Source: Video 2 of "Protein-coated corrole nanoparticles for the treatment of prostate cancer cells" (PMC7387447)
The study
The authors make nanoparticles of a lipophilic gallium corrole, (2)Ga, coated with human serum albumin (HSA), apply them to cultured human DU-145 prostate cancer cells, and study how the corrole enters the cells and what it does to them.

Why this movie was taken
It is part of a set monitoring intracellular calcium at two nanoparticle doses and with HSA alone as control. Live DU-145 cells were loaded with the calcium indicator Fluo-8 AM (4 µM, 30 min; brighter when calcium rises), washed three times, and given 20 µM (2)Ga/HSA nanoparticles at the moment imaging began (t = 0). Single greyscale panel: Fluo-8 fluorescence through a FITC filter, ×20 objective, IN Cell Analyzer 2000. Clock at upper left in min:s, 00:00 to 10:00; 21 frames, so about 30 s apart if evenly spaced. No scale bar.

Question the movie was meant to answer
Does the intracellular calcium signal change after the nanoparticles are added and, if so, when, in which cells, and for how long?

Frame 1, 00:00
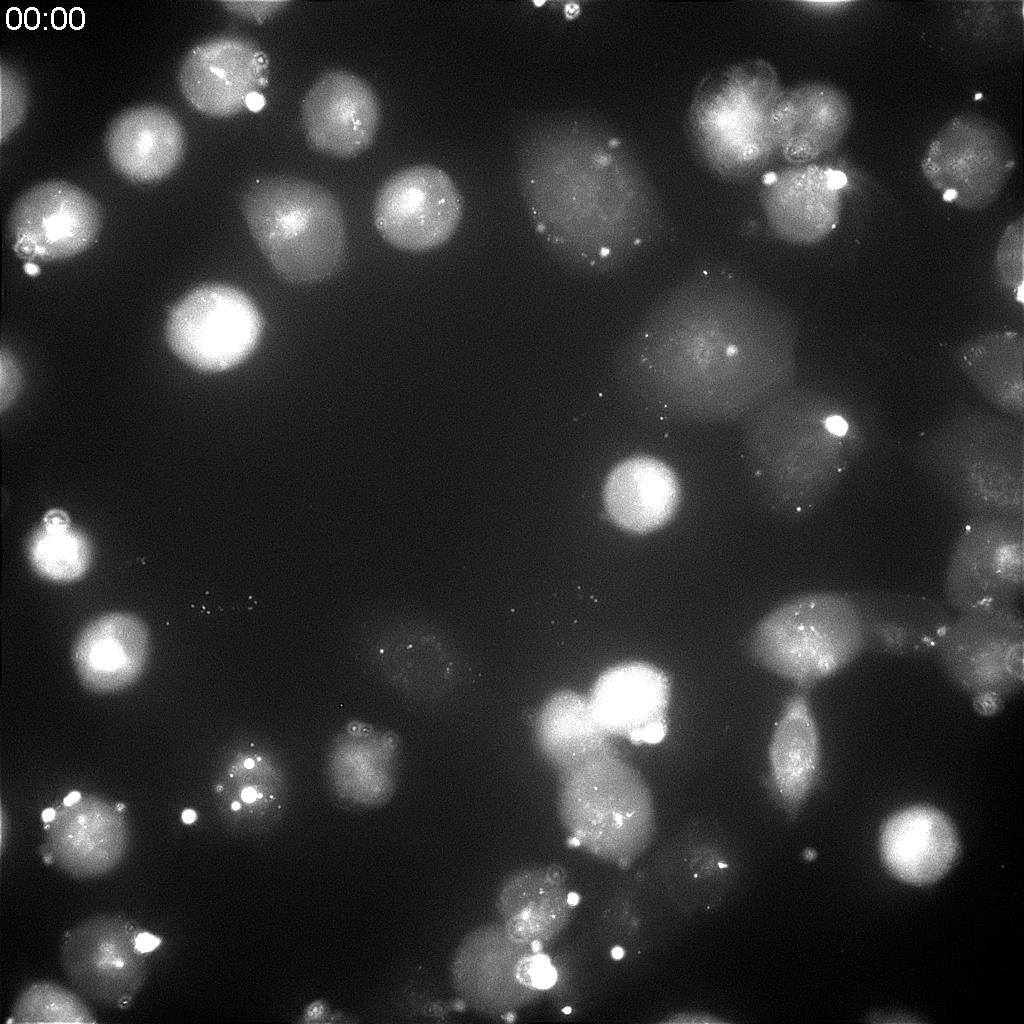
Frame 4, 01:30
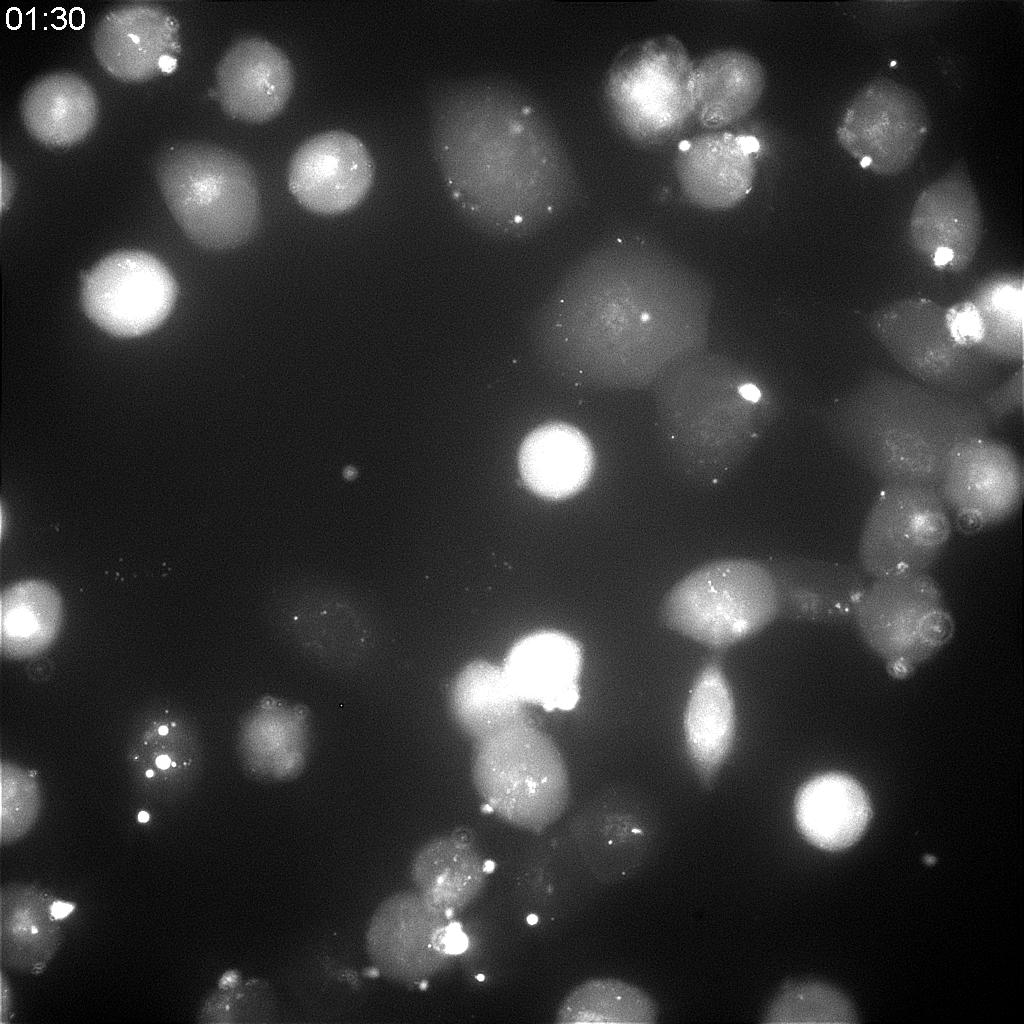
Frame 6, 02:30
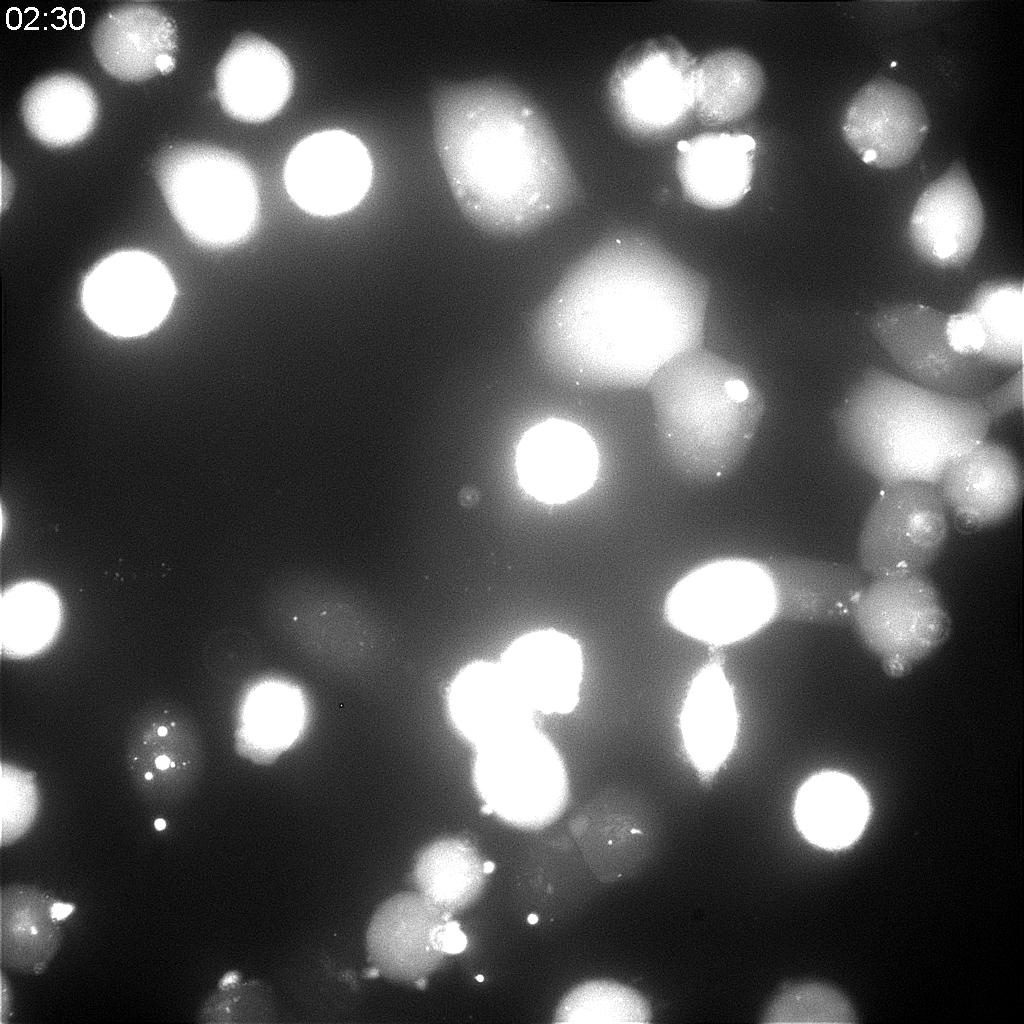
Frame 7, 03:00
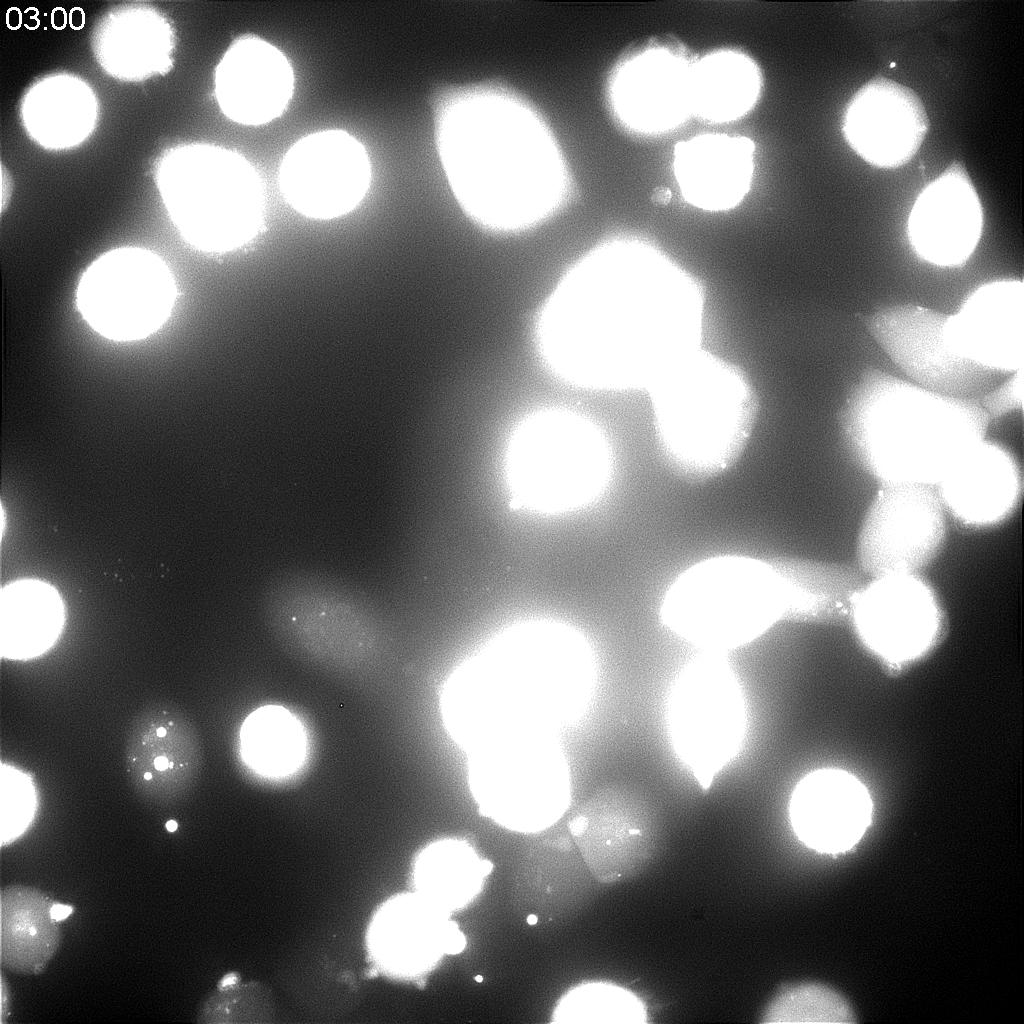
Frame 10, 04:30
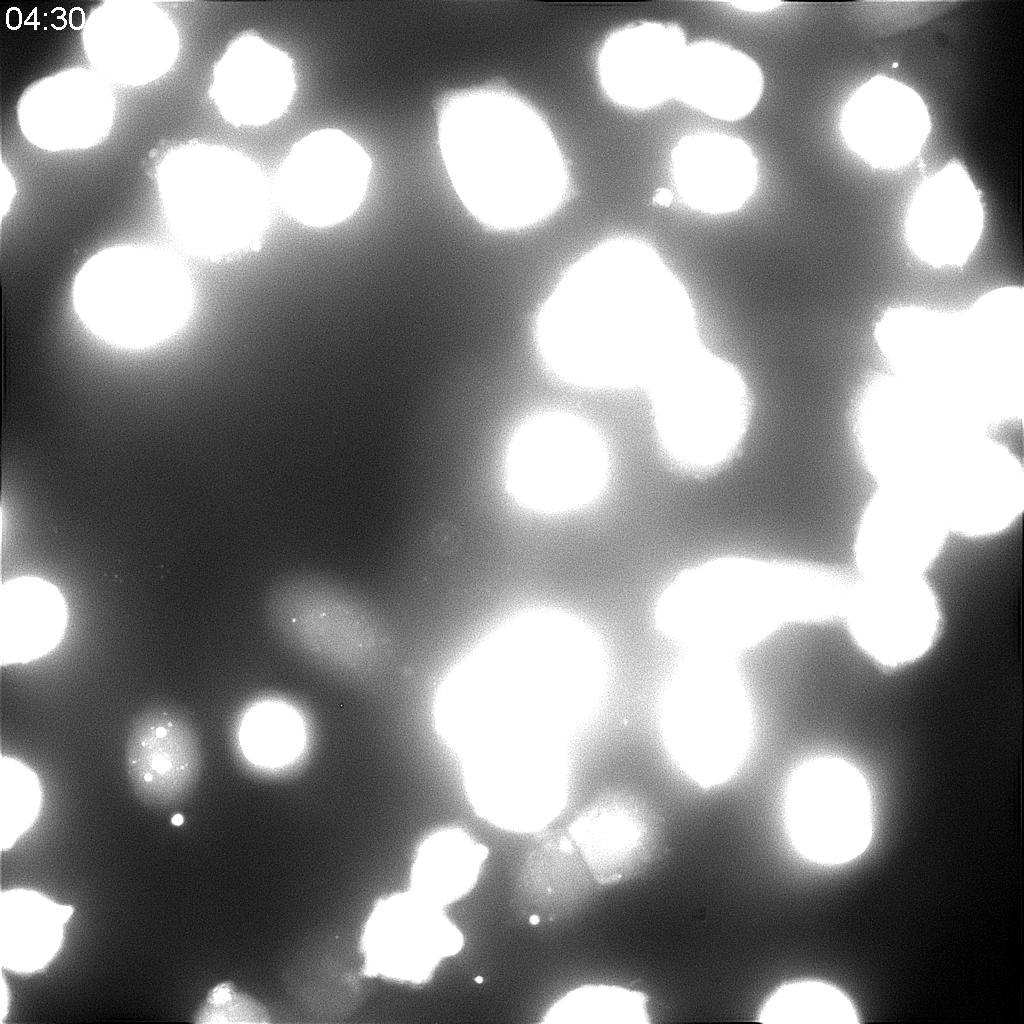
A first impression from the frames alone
Response latency may depend on position in the field, with many marginal cells lagging the centre, as a light-dependent trigger would predict. The spindle cell, the oval cell, the central rounded cell and the lower clump rise by 02:00, and the large spread cells near them follow by 02:30. At 03:00 most cells still clearly below saturation lie near a field edge (pointed right-hand cell, lower-left cell, bottom-edge cell) or are the very dim cells. The illumination visibly falls off toward the right side and corners. If light acting on membrane-bound corrole contributes, cells receiving more light should cross threshold sooner, and a two-minute lag followed by a near-synchronous surge would fit a cumulative dose. The upper-left group responds by 02:30 despite being off centre, so the pattern is imperfect. Dimmer illumination alone also delays saturation, so latency must be scored as fold change. A mixing front of nanoparticles is an alternative.

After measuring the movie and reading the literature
Well-lit cells surge earlier in "dark" calcium movies
In one movie (34 measurable cells), cells near the brightest part of the microscope's light tended to raise their calcium signal about 20 seconds sooner than cells further out, and a second treated field showed a similar pattern; whether the imaging light causes this is untested.

The deciding test, a neighbouring field never lit until 04:00, cannot be run on these movies. One test that could be run, whether latency is inversely proportional to light, came out against a light-only trigger. What follows is a pattern with an untested cause.

Nearly all measured DU-145 cells raise their calcium signal about two minutes after 20 µM gallium-corrole nanoparticles. The first reader suspected that the centre leads. Of 39 cells, 34 could be timed against their own baseline. The 11-12 cells nearest the illumination peak reached 1.25-fold at a median 105 s; the middle and outer groups at 123 and 126 s, with overlapping ranges (rho 0.55). Fitted from latencies alone, the centre fell at (512,448), near the independently measured light peak. There was no front across the field.

A second field agrees. In the 2 µM movie (23 cells), no gradient exists before the rise (rho 0.00 at frame 4); one develops with it (0.66 at 07:30, 0.57 at 10:00), although its best centre lies about 140 px right of the light peak. HSA and free-base corrole movies show no significant gradient, but few cells respond there. In Video S1, where corrole is deliberately excited, 15 of 16 cells rose above 1.3-fold in 30 s, again more where light was stronger (rho 0.52). Those are the Video 1 cells, so two independent fields support the pattern, not three.

Several measurements weaken it. Three late granular cells carry part of the trend; without them it is 0.45, and at 1.5-fold it is no longer significant. Glare from neighbours predicts latency as well as distance does and absorbs most of the distance effect in Video 2. The log-log slope on light is -0.3 to -0.5, not -1. In Video 7, uptake is mainly directional but also somewhat faster where light is stronger (rho -0.55; partial on x -0.32), so faster central delivery is not excluded.

I infer, at a little under even odds, that FITC imaging light shortens a delay otherwise set by corrole acting in the dark. Crowding, glare and delivery remain alternatives.

The paper (Figs 4 and S3) calls these conditions dark and reports only averaged calcium. It does report that CFP light accelerates the response. Separately, Video S1's first frame matches Video 1's last (correlation 0.97), so the photoexcited cells had apparently been treated and imaged for about ten minutes, not 30 s.

Light-driven calcium responses with photosensitizers, and harm from imaging light, are known. New here is only the within-field gradient under FITC imaging, in two fields.

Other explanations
1. Position-dependent biology (crowding, attachment, spread between neighbours), about 0.2. For: the centre of Video 2 is crowded with bright cells and glare is collinear with distance. Against: a second field with another layout shows a gradient too. Not tested separately.
2. Optical artefact (glare, black level, display), about 0.15. For: glare absorbs most of the partial in Video 2. Against: fold scoring, background subtraction, the 1.1x threshold, rho=0.00 at Video 1 frame 4, no significant gradient in Videos 3 or S3 (S3 frame 4 rho 0.28, p=0.11, is the largest). A clipped black level would inflate margin folds, the opposite sign (inference).
3. Delivery or mixing front, about 0.12. For: in Video 7 (24 cells) uptake half-time also falls with light, rho=-0.55 (partial on x -0.32), so faster central uptake is not excluded. Against: it is mainly directional there (x, rho=-0.79; best centre at the right edge), unlike Video 2. Contrast at the dark left margin of Video 7 is distorted by black clipping.
4. Chance or a few dying granular cells, about 0.08. For: 3 of 34 cells carry part of the trend; p values uncorrected. Against: permutation and the second field.

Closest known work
Nearest, opened: PMC7387447 (source). Same cells and corrole; CFP light speeds the calcium response at 2 µM. What is left as new: a within-field latency gradient aligned with illumination under FITC imaging alone, in conditions called dark, and the apparent reuse of the Video 1 field in Video S1.
PMC8718804 (opened, passages): blue imaging light alters PC3 prostate cancer cell motility, depending on intensity more than dose. No photosensitizer or calcium; no within-field gradient in the passages read.
PMC7601527 (opened, passages): photosensitizer proteins plus light trigger calcium oscillations; unilluminated cells stay flat. Deliberate light, other cell type.
Search abstracts only, not opened: PMC6829494 (photosensitizer activation, calcium, bystander cells), PMC2939899 (chlorins, rapid membrane permeabilization on illumination), PMC13628624 (single-cell permeabilization timing in bacteria), PMC7718758 (yeast photomorbidity set by cumulative dose), PMC7762844 (photosensitization by a fluorescent drug). In the searches made, none used a field's own illumination fall-off to test a drug described as dark-active.

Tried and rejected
Linear mixing front (no direction in Video 2). Pure light-dose reciprocity (slope too shallow). Baseline brightness as the cause (distance partial on baseline 0.46-0.49 at 1.25x and 1.15x, n=31). A first automatic analysis of Video 1 included border regions and gave rho 0.40 already at frame 7 with no rise; excluding border regions left 0.19 there and kept the late gradient. Automatic segmentation of Video 2 merged touching cells, so hand-placed regions were used. Several thresholds, light maps and covariates were tried; p values are uncorrected.

